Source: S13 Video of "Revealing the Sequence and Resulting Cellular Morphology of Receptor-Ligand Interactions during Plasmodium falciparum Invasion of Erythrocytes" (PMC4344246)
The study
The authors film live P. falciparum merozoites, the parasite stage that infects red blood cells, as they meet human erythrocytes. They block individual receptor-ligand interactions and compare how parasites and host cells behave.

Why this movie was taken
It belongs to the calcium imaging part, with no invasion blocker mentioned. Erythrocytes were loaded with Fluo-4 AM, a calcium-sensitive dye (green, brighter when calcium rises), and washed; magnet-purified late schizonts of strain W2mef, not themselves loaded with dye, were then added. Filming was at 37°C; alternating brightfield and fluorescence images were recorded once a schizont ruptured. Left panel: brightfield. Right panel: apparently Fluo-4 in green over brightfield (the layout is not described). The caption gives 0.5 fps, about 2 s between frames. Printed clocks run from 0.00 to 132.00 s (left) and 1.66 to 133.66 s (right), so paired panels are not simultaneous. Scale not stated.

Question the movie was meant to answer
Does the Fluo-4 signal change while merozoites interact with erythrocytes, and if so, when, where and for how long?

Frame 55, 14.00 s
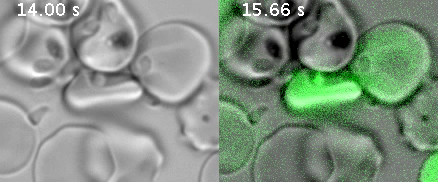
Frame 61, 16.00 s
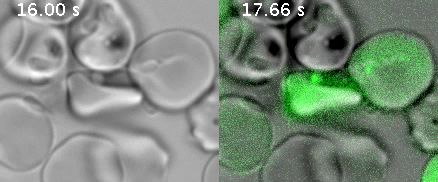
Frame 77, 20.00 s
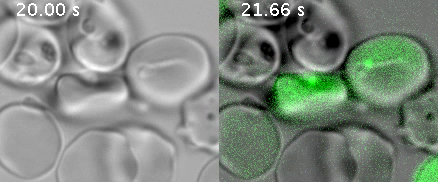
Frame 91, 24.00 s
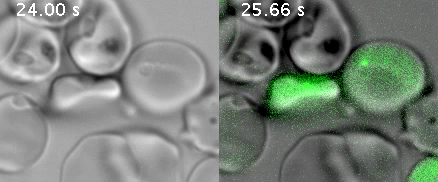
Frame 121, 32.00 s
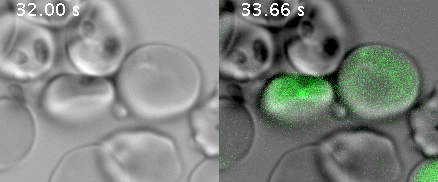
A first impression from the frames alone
A sub-cellular Fluo-4 focus lasts tens of seconds without filling the host and stays with a merozoite-sized outline. Frames: a compact spot appears by 15.66 s in the notch beside an oval body. It is clear to about 37.66 s, follows the cell through wedge, slab and cup shapes, and from 42 s lies with a small lens-like outline. It can be followed weakly to about 84 s. Established: calcium and small dyes spread across a red-cell cytosol within seconds, although binding to dye and buffers slows calcium. Inference: a discrete spot this durable is more easily explained by host dye in a compartment (parasite, rhoptry-injected vesicles, nascent vacuole or sealed membrane pocket) than by a calcium puff. Sustained entry at the junction remains possible. If confirmed, the spot would mark transfer or enclosure of host cytosol rather than calcium alone.

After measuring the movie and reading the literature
A lasting calcium-dye spot at the parasite tip
When malaria parasites entered two neighbouring red cells loaded with a calcium dye, a tiny bright spot appeared at each parasite contact and lasted about 20 seconds; this fits dye held in a small pocket at the parasite's tip, but a steady calcium leak is not excluded.

The test that would separate trapped dye from calcium, a calcium-insensitive host dye or bleaching of the spot, was not done in this study, so the mechanism below is inferred. What is seen comes from two cells in one field.

A merozoite invading a red cell presses its tip to the host membrane and empties its rhoptries there. Only the host cells carried Fluo-4 in this movie, so a bright spot at the contact means host dye and calcium have met. In 2 of 2 merozoites that I could follow, a compact focus appears at the contact and stays for about 20 s. In both cells it exceeds every nearby maximum in 12 of 12 images from 17.66 to 39.66 s; control positions scored none. The right-hand cell, overlooked by the first reader, is the cleaner case: it is flatter, and its cytosol only dims. The central cell was bright before its spot, so it cannot show whether the spot fills the host.

After 40 s the central history weakens. The peak jumps, then a dimmer patch lies near a lens-like outline to about 70 s. Later tracking is poor evidence, because the same search wins by chance in about half the images where the right spot has faded.

Does duration imply a compartment? It favours one, without proving it. In the R1-peptide movie one merozoite that cannot enter carries an equally compact focus for about 41 s. A lasting focus therefore does not require a sealed vacuole or trapped cytosol; a parasite-end pocket is enough. That culture was itself stained, which weakens the comparison. Against a lasting deposit, the S14 focus lasts only about 8-10 s and the paper's mean is 11.3 s. Steady calcium entry at an open junction remains possible. The calcium-free movie shows no focus in 66 images, but the opening step fails there, as the authors note.

The paper already reports the signal in 45.2% of invasions and draws host Fluo-4 entering the rhoptry neck. Light-sheet work supports that placement. These two foci are longer than average but within about 1.3 SD. If entry takes at most about 15 s, as in S1 Fig, and began near 14-16 s, they outlast it by several seconds; the end of entry itself was not measured. What remains is a modest, longer case of a known signal.

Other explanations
1. Sustained calcium entry or release at an open junction with a steady local gradient (about 25%). For: dye and host buffering slow calcium; in S11 and S14 the host brightens with or just after the focus. Against: the focus stays compact for about 20 s and the right host never rises. Not excluded.
2. Host cytosol or dye enclosed in the nascent vacuole or internal vesicles, the reader's main reading (about 12%). For: in the central cell the spot moves inward at 24-28 s and a weaker patch later lies near a lens-like outline. Against: S11 shows equal persistence without entry; continuity after 42 s is unproven.
3. Optical or thickness effect of folded, edge-on cells (about 8% for the focus to 40 s; a leading possibility for the faint late patch). For: folding, overlay saturation. Against: the focus is compact, sits at the contact, occurs in the flatter right cell, and pre-spot folds in the central cell give peaks of 27-46 against 52-99 later.

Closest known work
Nearest: PMC4344246 (source, opened): same spot, dye, movie and the dye-into-rhoptry idea, with a mean duration.
PMC8206130 (opened in passages): light-sheet Fluo-4, flux in 89% of 28 invasions, apical and outside the host membrane, also under R1 and cytochalasin D, with dye passing through a pore; onset is used as a time marker. No signal duration in passages read; its figures and movies not seen.
PMC9712106, PMC8184214, PMC10569788, PMC6594224 (opened by keyword): method text, citation of the spike, or no match. PMC2816683 (abstract only): calcium inside merozoites.
Left as new: only the length in these 2 cells (about 20 s) and the 41 s focus in one R1-blocked merozoite.

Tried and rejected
Decay of spot against host as a sealed/open test: rejected for saturation, clipping and falling haze.
Tracking to 84 s and beyond: the search also wins 7 of 15 where the right spot has faded.
Claim that the focus outlasts visible entry: narrowed. A round body is still visible in the right cell at 24-26 s and in the central notch to about 22 s. End of entry was not measured directly.
EGTA movie as negative control: 66 images without a focus, but uninformative.
S14 as a long focus: only four strong images.

